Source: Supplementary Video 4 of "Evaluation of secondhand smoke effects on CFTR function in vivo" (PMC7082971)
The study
The authors expose A/J mice to sidestream cigarette smoke or room air through a nose-only system, with or without the antioxidant N-acetylcysteine (NAC), and test ion transport by the CFTR anion channel, airway surface liquid and mucus transport.

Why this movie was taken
It is the representative video for the smoke + NAC group; the other videos show air, air + NAC and smoke alone. Wild-type (CFTR+/+) mice were exposed for 5 weeks (6 in the figure legends) with 40 mM NAC in the drinking water. The freshly excised trachea was imaged along its ventral surface by micro optical coherence tomography (μOCT), a reflectance method without dyes or added particles. Single greyscale panel; brighter means more reflected light. The authors use such images to measure airway surface liquid and periciliary liquid depths and follow naturally occurring mucus particles; none of these is labelled in the frames. No clock or scale bar is visible; frame interval and pixel size are not given.

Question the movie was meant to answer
Does material on the tracheal surface move in a smoke-exposed, NAC-treated mouse, and if so in which direction and how fast?

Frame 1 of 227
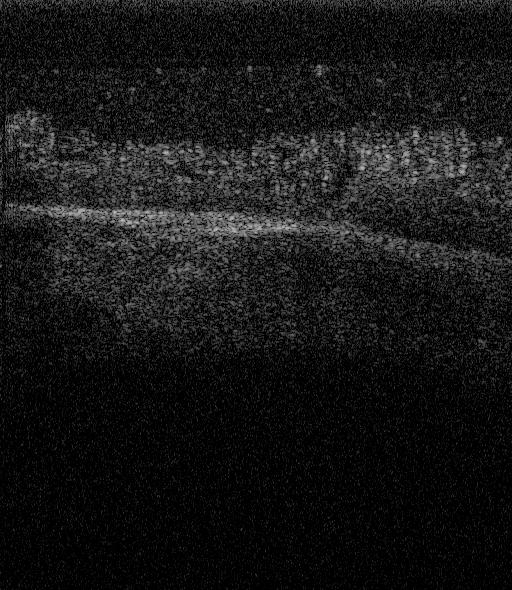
The tracheal lining is a mucociliary escalator. Ciliated cells beat in a thin periciliary liquid and push the overlying mucus, normally toward the larynx, while secretory cells supply mucins. CFTR helps keep the surface hydrated by passing chloride and bicarbonate, with water following. In other work, cigarette smoke impairs CFTR, partly through oxidants and acrolein (PMC5937428), and smoke extract thins the surface liquid and slows mucus (PMC3387224). NAC replenishes glutathione and can also cut mucin disulfide bonds, so any benefit here could come by more than one route. The movie tests whether surface material still moves after smoke plus NAC.

From the lumen inward, fluid with sparse flecks lies over a bright, granular, uneven band; beneath that comes a finer-textured layer, then a strongly scattering sheet, probably the basement membrane and upper lamina propria. The finer layer is probably the epithelium: in the study's air-exposed trachea a layer about as thick lies on a similar sheet and faces clear fluid, with no granular band. The band is then probably thick mucus, perhaps with shed cells, resting on the surface. Narrow low-scattering slits along its lower edge may be periciliary liquid. Dense scattering in swollen epithelium is the alternative. One still frame cannot show ciliary beating or transport.

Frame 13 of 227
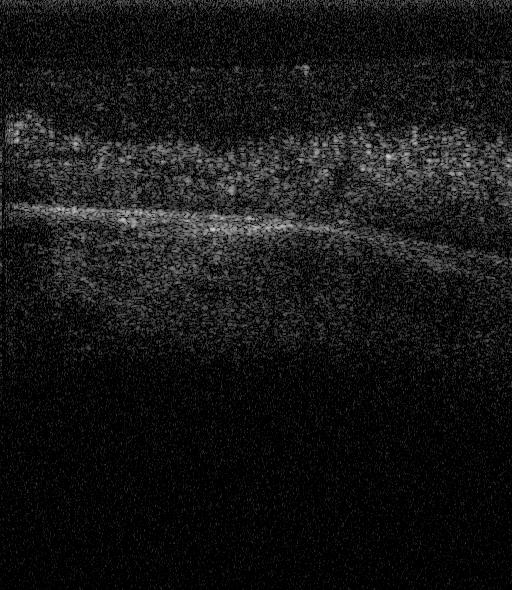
Fluid above the trachea is moving over a stationary wall, and it moves more slowly with depth. Distinct flecks just under the straight upper boundary, probably the air-liquid interface, keep their depth and drift steadily toward the end of the section with the raised mound. Flecks about halfway down cover roughly half that distance, and one touching the granular band does not move. The sheet, the mound and the dark gap in the band stay in place, so sliding of the whole specimen does not explain the drift. The flecks' persistence shows that they are real objects, probably mucus or debris, rather than speckle.

This ordering suggests fluid dragged along near its upper boundary and held back by the band, whereas cilia working directly on clear fluid would drive the layer next to their tips best. At the band's lower edge near the mound, one small spot already brightens and dims rapidly, a first hint that cilia may be beating beneath the band. Without orientation or scale, I cannot assign laryngeal direction or speed.

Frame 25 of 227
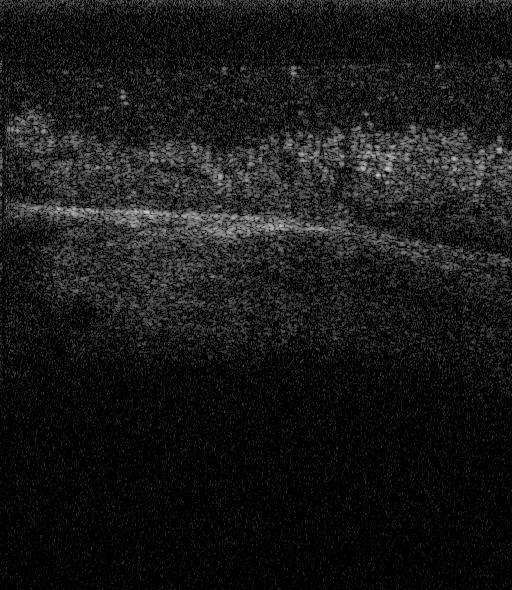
Cilia appear to be beating under the granular band while the fluid above it flows. At the band's lower edge, on the mound side, a small fixed spot brightens and dims about every three frames, as a ciliary tuft would, whereas the deeper tissue flickers without rhythm. Sampling this coarse could disguise a faster beat. Because the spot lies beneath the band, it supports reading the band as mucus on top of ciliated epithelium.

The upper fluid keeps its pace: the fleck followed earlier and its neighbours move toward the mound by equal distances. A paired scatterer closer to the band brightens as it enters the imaging plane and creeps the same way at well under half their speed, and a reflector at the band's surface hardly moves. Flow thus falls with depth instead of being strongest near the cilia, so the beat beneath the band does not visibly carry the fluid above it. The band's gap, the mound and the sheet stay in place.

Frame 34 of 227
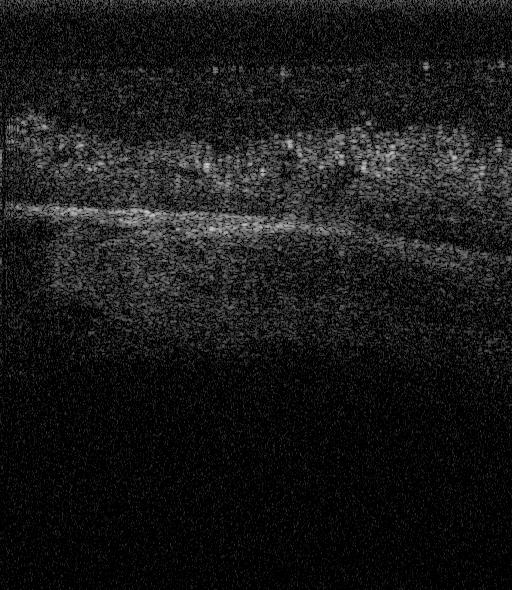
The fluid near the upper boundary keeps moving as a coherent layer. Separate flecks continue steadily toward the mound and almost keep their spacing, so they probably share one flow, or ride together near the surface, rather than being pushed individually.

The deeper paired scatterer creeps the same way at roughly a quarter to a third of the flecks' pace, then fades. Farther from the mound, flecks at intermediate depth travel faster than the pair, so the slowing is graded with depth and may be stronger beside the mound. Fading needs some motion across the imaging plane too, but slow flow along the section is enough to explain the pair's shift.

Within the granular band, individual reflectors brighten or dim in place over several frames instead of travelling toward the mound. If the band is mucus, it is nearly stuck here. The clearest transport is still far above the epithelium, and NAC's contribution cannot be judged from it.

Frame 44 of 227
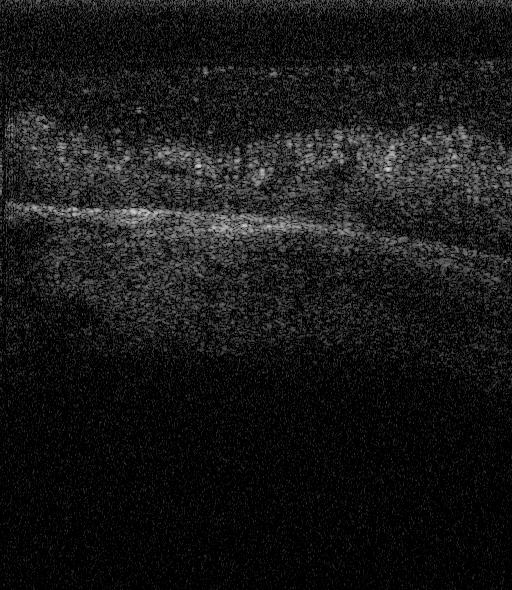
The fluid above the trachea still moves fastest near its upper boundary and slowest near the granular band. The upper flecks continue steadily toward the mound with their spacing nearly kept. A new fleck appears roughly midway between them and the band on the mound side, stays visible to the end and barely creeps along the section. At a similar or slightly higher level far from the mound, another covers about half the upper flecks' distance. Speed therefore depends on position along the wall as well as depth, as it would if the mound blocked or diverted flow.

Slow fluid over a nearly fixed band with faster fluid above fits a current dragged along from its surface. Ciliary drive acting on this fluid would be expected to move the layer beside the band well. The spot beneath the band near the mound keeps its rapid flicker, so cilia may be beating without moving the fluid above.

Within the band, a bright reflector holds its place throughout, consistent with stuck mucus. NAC's benefit remains unresolved.

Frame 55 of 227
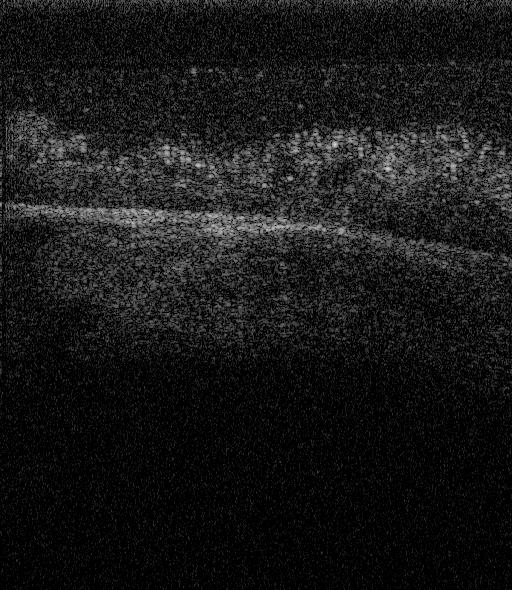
The fluid near the upper boundary keeps flowing over an almost fixed wall. The two clearest flecks advance toward the mound at a steady pace with their spacing nearly unchanged, so the layer carrying them behaves coherently and shows no pulsing.

Lower down, the slow fleck that appeared last time is soon lost, but two others at intermediate depth beside the mound remain and cover about a third to half of the upper flecks' distance. Away from the mound, a deeper fleck moves at a similar fraction. These lasting tracks make slow flow along the section the better explanation for the deeper particles, although some also cross the plane.

Beneath the band, the spot near the mound flickers strongly and rhythmically, as a beating ciliary tuft would. The band's own reflectors hold position or fade in place, so the material between this beating and the fluid is barely moving. That is how thick mucus poorly coupled to its cilia would behave.

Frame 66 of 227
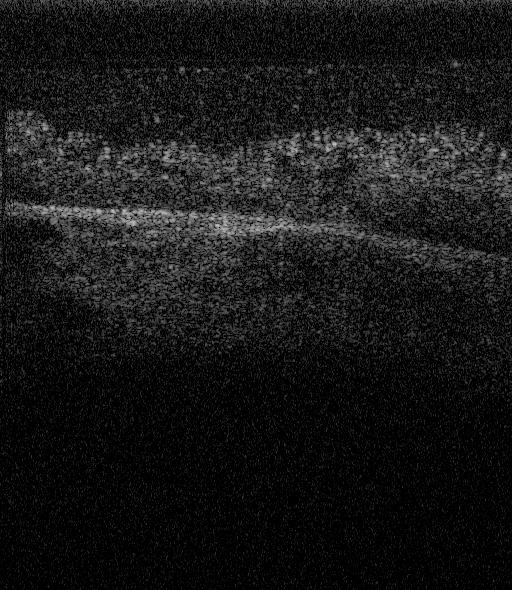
The fluid above the trachea now shows a graded profile, with its motion along the section weakening toward the granular band. The leading flecks near the upper boundary keep their steady drift toward the mound, and newly visible flecks farther back at about that level move the same way. Roughly midway down, a faint particle creeps along at less than half their pace. Nearest the band, two scatterers appear and barely shift along the section.

This ordering favours fluid sheared from above, perhaps by a surface current, rather than vigorous ciliary drive of this fluid. Some cross-plane transport remains possible, especially for short-lived scatterers.

The band stays anchored as its reflectors brighten or dim in place, consistent with adherent mucus. Beneath it, one spot on the mound side still fluctuates quickly, probably a beating tuft, although the rhythm stands out less clearly than before. Beating without carriage of the overlying mucus would not amount to clearance, and NAC's benefit cannot be read from it.

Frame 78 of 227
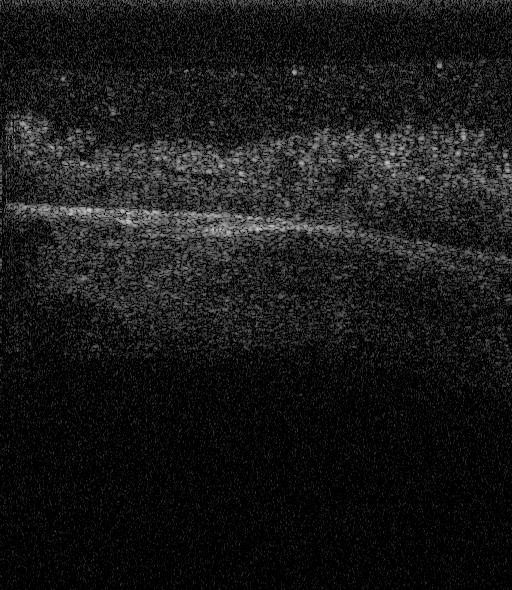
The surface layer keeps flowing, and the fluid beneath it still slows by degrees. The two brightest flecks near the upper boundary, far apart along the section, advance equally and steadily toward the mound, as expected if one coherent current carries them. Away from the mound, particles about halfway down cover around half their distance, deeper ones a third or less, and one near the granular band moves little. Beside the mound, a pair of scatterers stacked one above the other comes into view and holds its place. The fluid is therefore almost at rest in that pocket, but not everywhere below the surface layer.

The mound, probably a mucus clump, may shelter the pair. As a guess, the two could also belong to a mucus strand tethered there.

The suspected ciliary tuft beneath the band flickers strongly again with its three-frame rhythm. The band above it shows only in-place flicker, so beating and movement of the fluid remain uncoupled in this section.

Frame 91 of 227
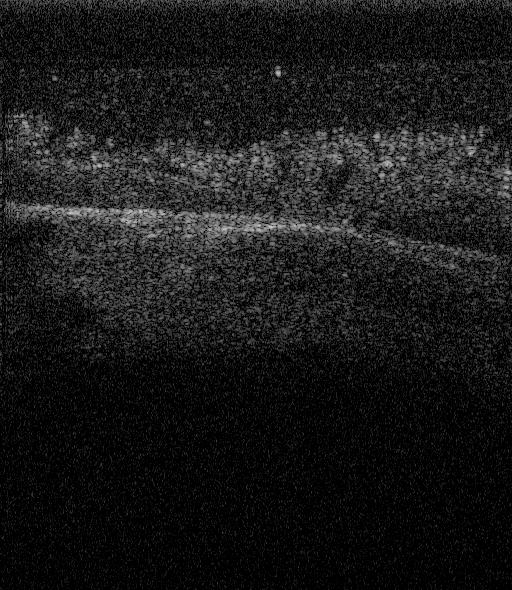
The fluid above the trachea is still sheared, moving fastest near its upper boundary and slowing toward the granular band. The two brightest upper flecks advance together steadily toward the mound, until the rear one weakens near the end. A fleck only slightly deeper, above the flank of the mound, covers a little over half their distance, and one just above the band creeps perhaps a quarter as far. Flecks as shallow as the one beside the mound, but farther from it, cover more ground, so the mound probably slows flow locally.

The stacked pair beside the mound fades in place early in the interval, which weakens my guess of a tethered mucus strand; it may simply have left the imaging plane.

The band's reflectors and gap stay anchored, and the spot beneath the band continues to flicker rhythmically. Surface-driven flow over barely moving mucus still fits best, with cilia beating underneath. No NAC effect can be inferred.

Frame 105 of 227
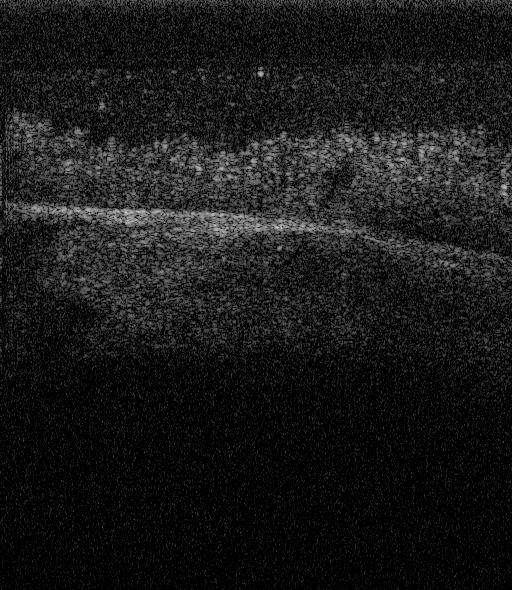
The fluid near the upper boundary keeps flowing at about its earlier steadiness, and the fluid below follows more slowly. The brightest upper fleck advances toward the mound in small, even steps without stalling, so whatever drives this layer is continuous at this sampling rate. A slightly deeper fleck covers about three quarters of its distance, one at middle depth about a third, and the slow fleck just above the granular band hardly shifts.

Beside the mound the same depths are slower still. A scatterer midway between the upper layer and the band there brightens and makes little or no clear advance. Its appearance in place means something crossed into the imaging plane, but the low speed around it fits fluid held back by the mound. Speed therefore depends on both depth and position along the wall.

The band's gap and the sheet stay fixed. The rhythmic spot beneath the band persists, so cilia probably still beat there, but carriage of mucus by them, and any protection by NAC, remain undemonstrated.

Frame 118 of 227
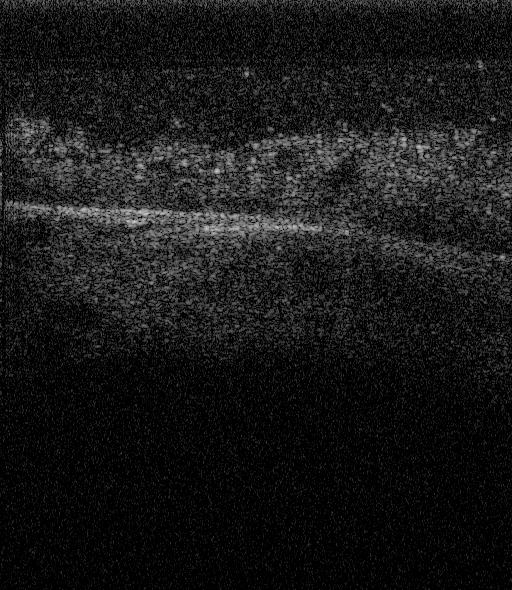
The fluid near the upper boundary keeps flowing steadily, while particles nearer the trachea's surface move progressively less. The brightest upper fleck advances toward the mound in small, even steps, and one a little deeper keeps almost the same pace. A fleck at middle depth covers about half that distance, and those just above the granular band barely creep. The scatterer near the mound's flank holds its place and fades. A new fleck also becomes visible at the upper boundary far behind the bright one and shifts the same way.

The wall itself shows no lasting change. The sheet keeps its two overlapping strands and its strength along the section, and the gap in the band keeps its place. Momentary differences in texture there are reflectance flicker, not tissue relaxation, and the wall does not slide along the section.

Beneath the band the rhythmic spot near the mound is strong, so probable ciliary beating continues under mucus that is hardly being carried.

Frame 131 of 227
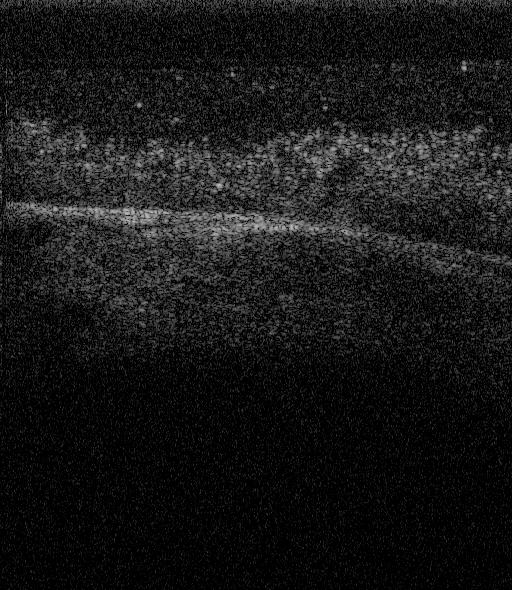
The fluid near the upper boundary keeps flowing as one coherent layer over a nearly fixed trachea. The fleck first glimpsed far behind the leading one now persists throughout, and both travel toward the mound in small, even steps over almost equal distances. That match across a wide span fits a shared current applied near the surface; it gives no local evidence of ciliary drive.

Below it, two mid-depth flecks away from the mound cover roughly half the upper distance, while the scatterer just above the granular band stays almost in place. A mid-depth fleck close to the mound's flank is visible without clear advance, so fluid there remains slow for its depth.

The sheet and the gap in the band keep their form. Beneath the band, the spot near the mound keeps its rhythm, and a second spot just beyond it also alternates rapidly. Beating cilia are the likeliest cause, yet the mucus over them does not travel with any comparable speed. NAC's protection cannot be judged from this section alone.

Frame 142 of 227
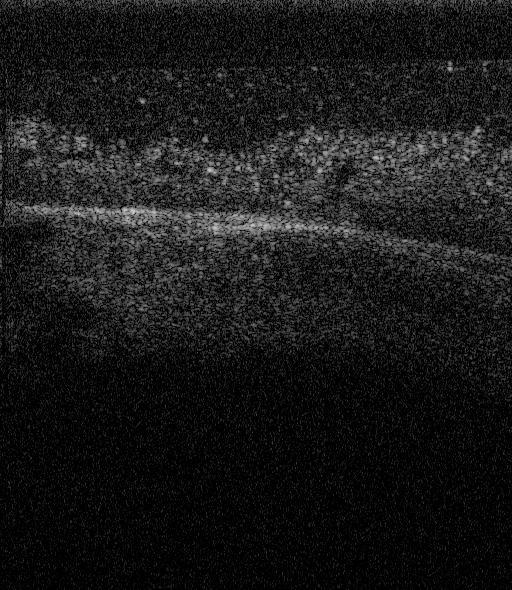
The fluid near the upper boundary keeps flowing as one layer, while material at the granular band's surface stays essentially at rest. The brightest fleck and the one trailing it advance together toward the mound in small, even steps, and a fainter fleck far ahead shifts by about the same amount. Mid-depth flecks cover around half that. A shared current applied near the surface still explains this best.

Near the mound's flank, two separate scatterers at almost the same level overlap in time, and each creeps slightly toward the mound. Two scatterers at the upper edge of the band hold position once they become distinct, as expected for stuck mucus or debris.

The suspected ciliary tuft beneath the band keeps its rhythm, and its neighbour flickers too. Cilia that probably still beat under nearly stationary mucus point to weak coupling between them and the material above, rather than to lost beating. Whether smoke, NAC or excision caused this cannot be told here.

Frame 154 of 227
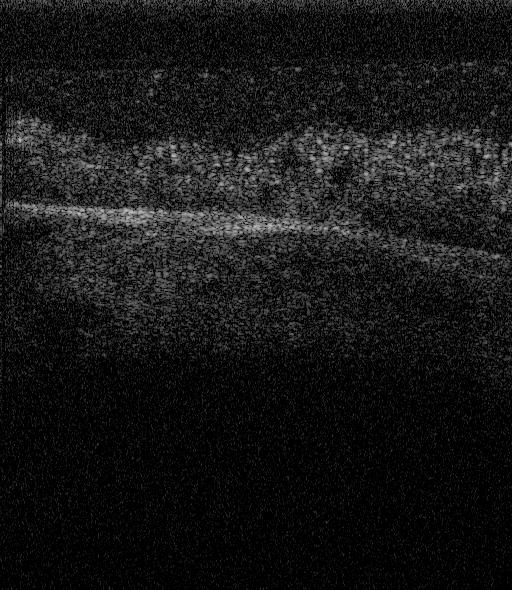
The fluid near the upper boundary is still carrying material steadily toward the mound, while particles below it advance less. The brightest fleck and the one trailing it move in small, even steps with their spacing almost kept, then both weaken before the end. The scatterer near the mound's flank creeps toward the mound at about a third of their pace before it is lost. At the opposite end, a fleck just above the granular band does the same for several frames and disappears.

Within the band, a second low-scattering pocket darkens beside the original gap, while that gap looks somewhat rounder. The tissue below the gap returns slightly more light than its surroundings, as if little is absorbed or scattered on the way, so fluid-filled spaces or folds are likely. Active secretion is possible but not shown.

The rhythmic spot beneath the band continues near the mound. The band itself still behaves as mucus that is barely moved by the cilia probably beating below it.

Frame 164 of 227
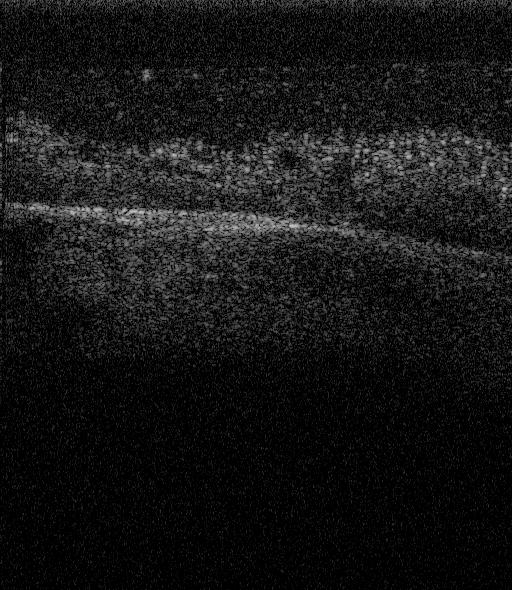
The current near the fluid's upper boundary is still running, and the wall gives firmer evidence that this is true fluid transport. The clearest fleck moves toward the mound in small, even steps while brightening, and one behind it shifts by about the same amount. Meanwhile a point reflector in the tissue beneath the sheet stays in place, as does a bright spot in the granular band until it dims. The specimen is therefore not sliding along the section.

A fainter scatterer below the leading fleck covers about half its distance, and flecks at that depth or deeper away from the mound also lag, as expected for flow slowing with depth. Another appears lower down near the mound's flank and barely moves.

The second pocket in the band persists beside the first, which remains a dark, slanting cleft. A fold or fluid-filled crevice would look like this; secretion is not shown. The spot beneath the band keeps its rapid flicker, so cilia probably beat there, but they are not seen carrying the mucus.

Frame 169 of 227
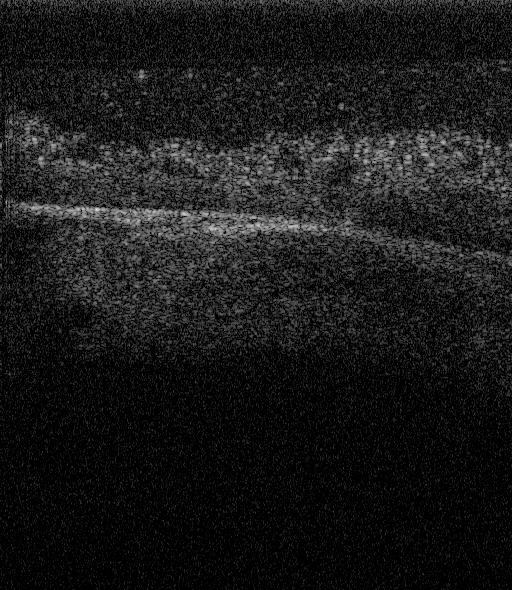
The current near the fluid's upper boundary continues unchanged, and the wall beneath it stays in place. The leading fleck and the one trailing it both take small, even steps toward the mound and keep their spacing, so they still appear to ride in one coherent layer.

A new scatterer sharpens well below that layer, above the cleft in the granular band and away from the mound. It edges the same way, but over too few frames to fix its speed. It is probably a mucus fleck or debris entering the plane.

In the band, the cleft holds its position and size while its neighbouring pocket becomes less distinct. A fold or crevice in slowly deforming mucus would do this, and so would a slight shift of the section across the plane; secretion is not shown. The interval is too short to judge the rhythm of the spot beneath the band.

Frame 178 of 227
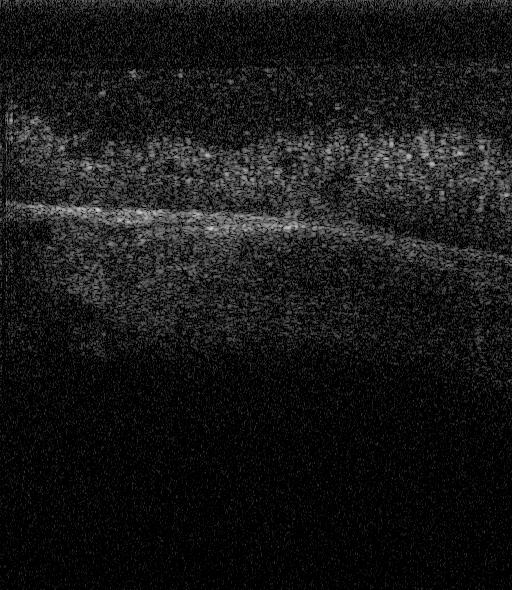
The fluid is sheared from its upper boundary down toward a nearly fixed wall, and one particle now shows this clearly. The scatterer above the low-scattering cleft persists throughout and creeps toward the mound at roughly half the upper flecks' pace. The leading fleck and its trailing neighbour keep moving in small, even steps, so the upper current is steady. Their coexistence with a lasting slow particle fits flow dragged from above better than vigorous ciliary propulsion of this fluid. Some cross-plane transport is not excluded.

Near the mound's flank, a fleck becomes distinct and advances less than half as far as the upper ones, although it lies higher than the scatterer above the cleft. Fluid beside the mound is thus slow for its depth.

Within the granular band, a reflector sharpens and then holds its place, as expected for stuck mucus. The rhythmic spot below the band is weaker now but still present. NAC's contribution remains unresolved.

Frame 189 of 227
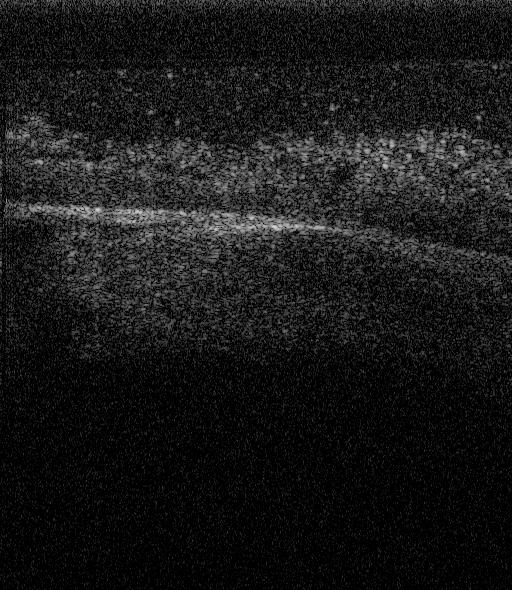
The fluid remains sheared between a moving upper layer and a nearly fixed band, and both depth and the mound set its speed. The leading upper fleck and its trailing neighbour advance together in small, even steps, while the scatterer above the low-scattering cleft brightens and covers a little under half their distance. Scatterers just above the granular band, on both sides of the section, shift little. At one intermediate depth, however, a fleck beside the mound travels only about half as far as one in the middle of the section.

Drag from the slow band explains the trend with depth, and shelter or sideways diversion by the mound probably explains the extra slowing beside it.

Within the band, a bright reflector fades without travelling and the cleft keeps its place. The spot under the mound-side part of the band still flickers in rhythm. The cilia probably beating there are therefore not the visible source of this flow, although they may drive motion across the plane.

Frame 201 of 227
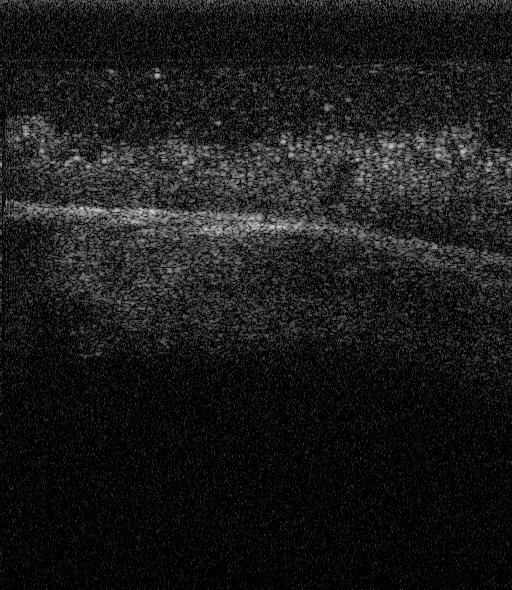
The fluid still slows progressively from its upper boundary toward the granular band. The brightest upper fleck sharpens as it advances steadily toward the mound, while the lasting scatterer above the low-scattering cleft covers about half that distance. A fainter companion slightly higher beside that scatterer moves an intermediate amount. Because these two lie close together along the wall, their difference points to depth as what sets speed within that stretch. That fits a current driven from above and slowed by drag from the nearly stationary band.

Nearest the band, scatterers on the mound side hold almost still, while those at the opposite end creep slightly toward the mound.

The cleft stays in place, drawn out toward the sheet, probably a fold or crevice. Beneath the mound-side band, the suspected tuft keeps its rhythm. Cilia therefore probably still beat, but carriage of the mucus by them, and any NAC benefit, remain unshown.

